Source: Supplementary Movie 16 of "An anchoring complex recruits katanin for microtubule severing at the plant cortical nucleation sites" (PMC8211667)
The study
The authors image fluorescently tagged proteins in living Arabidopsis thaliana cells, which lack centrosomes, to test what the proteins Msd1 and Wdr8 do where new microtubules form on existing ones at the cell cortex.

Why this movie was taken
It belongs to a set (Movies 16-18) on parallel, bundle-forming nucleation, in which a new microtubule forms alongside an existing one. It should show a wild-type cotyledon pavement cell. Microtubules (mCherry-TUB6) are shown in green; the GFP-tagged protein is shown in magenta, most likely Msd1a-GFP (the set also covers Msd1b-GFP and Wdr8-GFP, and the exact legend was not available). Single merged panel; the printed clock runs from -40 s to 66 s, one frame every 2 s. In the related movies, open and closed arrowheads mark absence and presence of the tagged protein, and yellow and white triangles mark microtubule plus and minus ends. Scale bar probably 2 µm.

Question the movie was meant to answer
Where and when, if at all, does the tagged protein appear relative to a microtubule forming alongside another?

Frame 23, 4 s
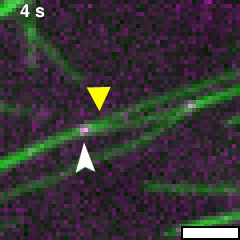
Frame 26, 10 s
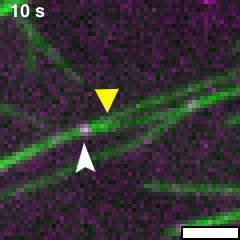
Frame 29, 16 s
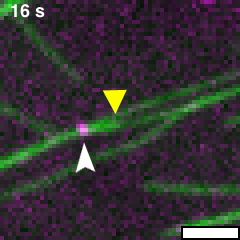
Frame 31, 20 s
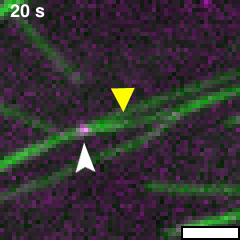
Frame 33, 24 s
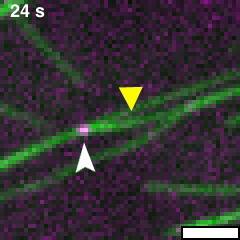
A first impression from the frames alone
One fixed site binds the tagged protein, loses it, and rebinds it for over 40 s with no visible daughter. Seen: a weak focus holds one place from about 2 to 16 s and is undetectable from 18 to 22 s. It returns within about a pixel at 24-28 s, becomes stronger, and stays to 66 s. No separate new end leaves it, and a step in tubulin signal was already there. Known: related work places the Msd1-Wdr8 complex at minus ends and γ-tubulin sites. Inference: the protein may exchange on a persistent docking feature, such as an old minus end or an inactive γ-tubulin complex. If so, its arrival does not always mean that a nucleation is starting. A hidden parallel daughter remains possible.

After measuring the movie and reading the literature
Anchor protein leaves and returns to one spot
In one plant-cell movie, a protein that anchors new microtubules sat at one point on existing microtubules, fell below detection for about six seconds and came back brighter at the same point, with no new microtubule seen leaving in the next 22 seconds or so.

The deciding test is missing: no γ-tubulin label is present in this movie, so what stayed at the site during the gap is unknown. Movie 9, which has both labels, was not opened, and the movie and call limits are used up.

What is seen is one site in one movie. The movie shows Msd1a-GFP at the birthplace of a microtubule growing alongside another. About 4 µm away, just beyond where two older microtubules merge, a second Msd1a spot appears at 2 s, lasts to 16 s, is at background at 18, 20 and 22 s, then returns at 24 s and brightens to the end. It returns to within a pixel. Both stays are far outside on-microtubule noise, and the neighbouring spot remains bright in the gap. Against this reading, tubulin at the site dips about 5% in the gap; that is too small to explain the loss alone.

The marked daughter raises tubulin along its path by about 38 units. Nothing like that leaves the second site in either direction until about 46 s, when the marked plus end arrives and hides later births. So the wait without a visible daughter is about 22 s, not over 40 s, and it is ordinary: the paper gives 20.6 ± 16.9 s from γ-tubulin marker arrival to nucleation. The older tubulin step is broadly what two merging microtubules give.

Repetition is thin. In Movie 5 (one wild-type cell, 71 stays), 8 pairs at 6 sites passed an automated test, against 0.17 (maximum 2) at shifted positions, but only 2 sites empty fully; that stricter count had no control of its own. Movie 5 has no microtubule channel. None of 3 marked foci in Movies 1, 17 and 18 shows a gap. The wdr8 cell gave 0 of 31, too few to mean anything.

I favour re-recruitment to something that stayed put, at about even odds. The main rival is that a whole complex left and another landed at a favoured place; the authors' statement that Msd1a and the γ-tubulin marker disappear together supports it. The movie cannot choose.

Much is already in print. Supplementary Fig. 5a displays this gap and return, unmarked, and Fig. 1e reports 52.1% of 962 Msd1a particles on microtubules without nucleation, so arrival without nucleation is known. Not found in the passages read, nor in a limited open-access search, is a description of one site emptying and refilling.

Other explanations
1. Two successive whole complexes land at a favoured place, just beyond where two microtubules merge (about 35%). For: joint disappearance of Msd1a and MZT1; non-nucleating MZT1 stays of 14.0 ± 20.7 s resemble the first stay. Against: return within a pixel, though a lattice feature or augmin could give that. Untested.
2. Continuous occupancy below detection, by blinking or axial motion (about 12%). For: 6 of 8 Movie 5 pairs keep signal or are noisy; 5% tubulin dip here. Against: three frames near zero, neighbouring spot still bright.
3. Sliding off and back along the lattice (about 2%). Corridor maxima in the gap are 3.4 (right), 3.1 and 2.5 (left) robust SD; pre-event maxima reach 3.8. A coarse scan elsewhere found 15 of 795 consecutive-frame pairs above 3.5, possibly including annotations.
4. Noise or bleed-through (under 1%). Both stays far exceed on-microtubule noise.
Separate point: a full-intensity daughter is not seen before about 46 s on either side; a very short one, or one born later, is not excluded.

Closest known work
PMC8211667 (source, opened in passages): nearest. Same event displayed in Supplementary Fig. 5a, non-nucleating foci counted in Fig. 1e, Msd1a following MZT1 to fixed sites. Left as new: only the description of one site emptying and refilling.
PMC10095862 (review, opened in passages): Msd1-Wdr8 is recruited just after γ-tubulin complexes; complexes recycle to a cytoplasmic pool. No refilling of one site in those passages.
PMC4203123 (opened by keyword, no match): nucleation modes by abstract.
PMC3212562 (abstract only): γ-tubulin complex parts at cell edges after division; different place and proteins.
Searches cover titles and abstracts of open papers; key γ-tubulin imaging papers may be missed.

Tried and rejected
Focus loss as sole cause (neighbour spot bright, though tubulin dips 5%). Sliding (patches at noise level). Tubulin step as evidence of a buried end (merging microtubules broadly suffice; not excluded). Full-intensity daughter before 46 s (control daughter detected). Six of 8 Movie 5 pairs as clean returns (dimming or noise). wdr8 zero as a contrast (too few stays). First draft's statement that saturation was excluded: withdrawn, not tested at the site.

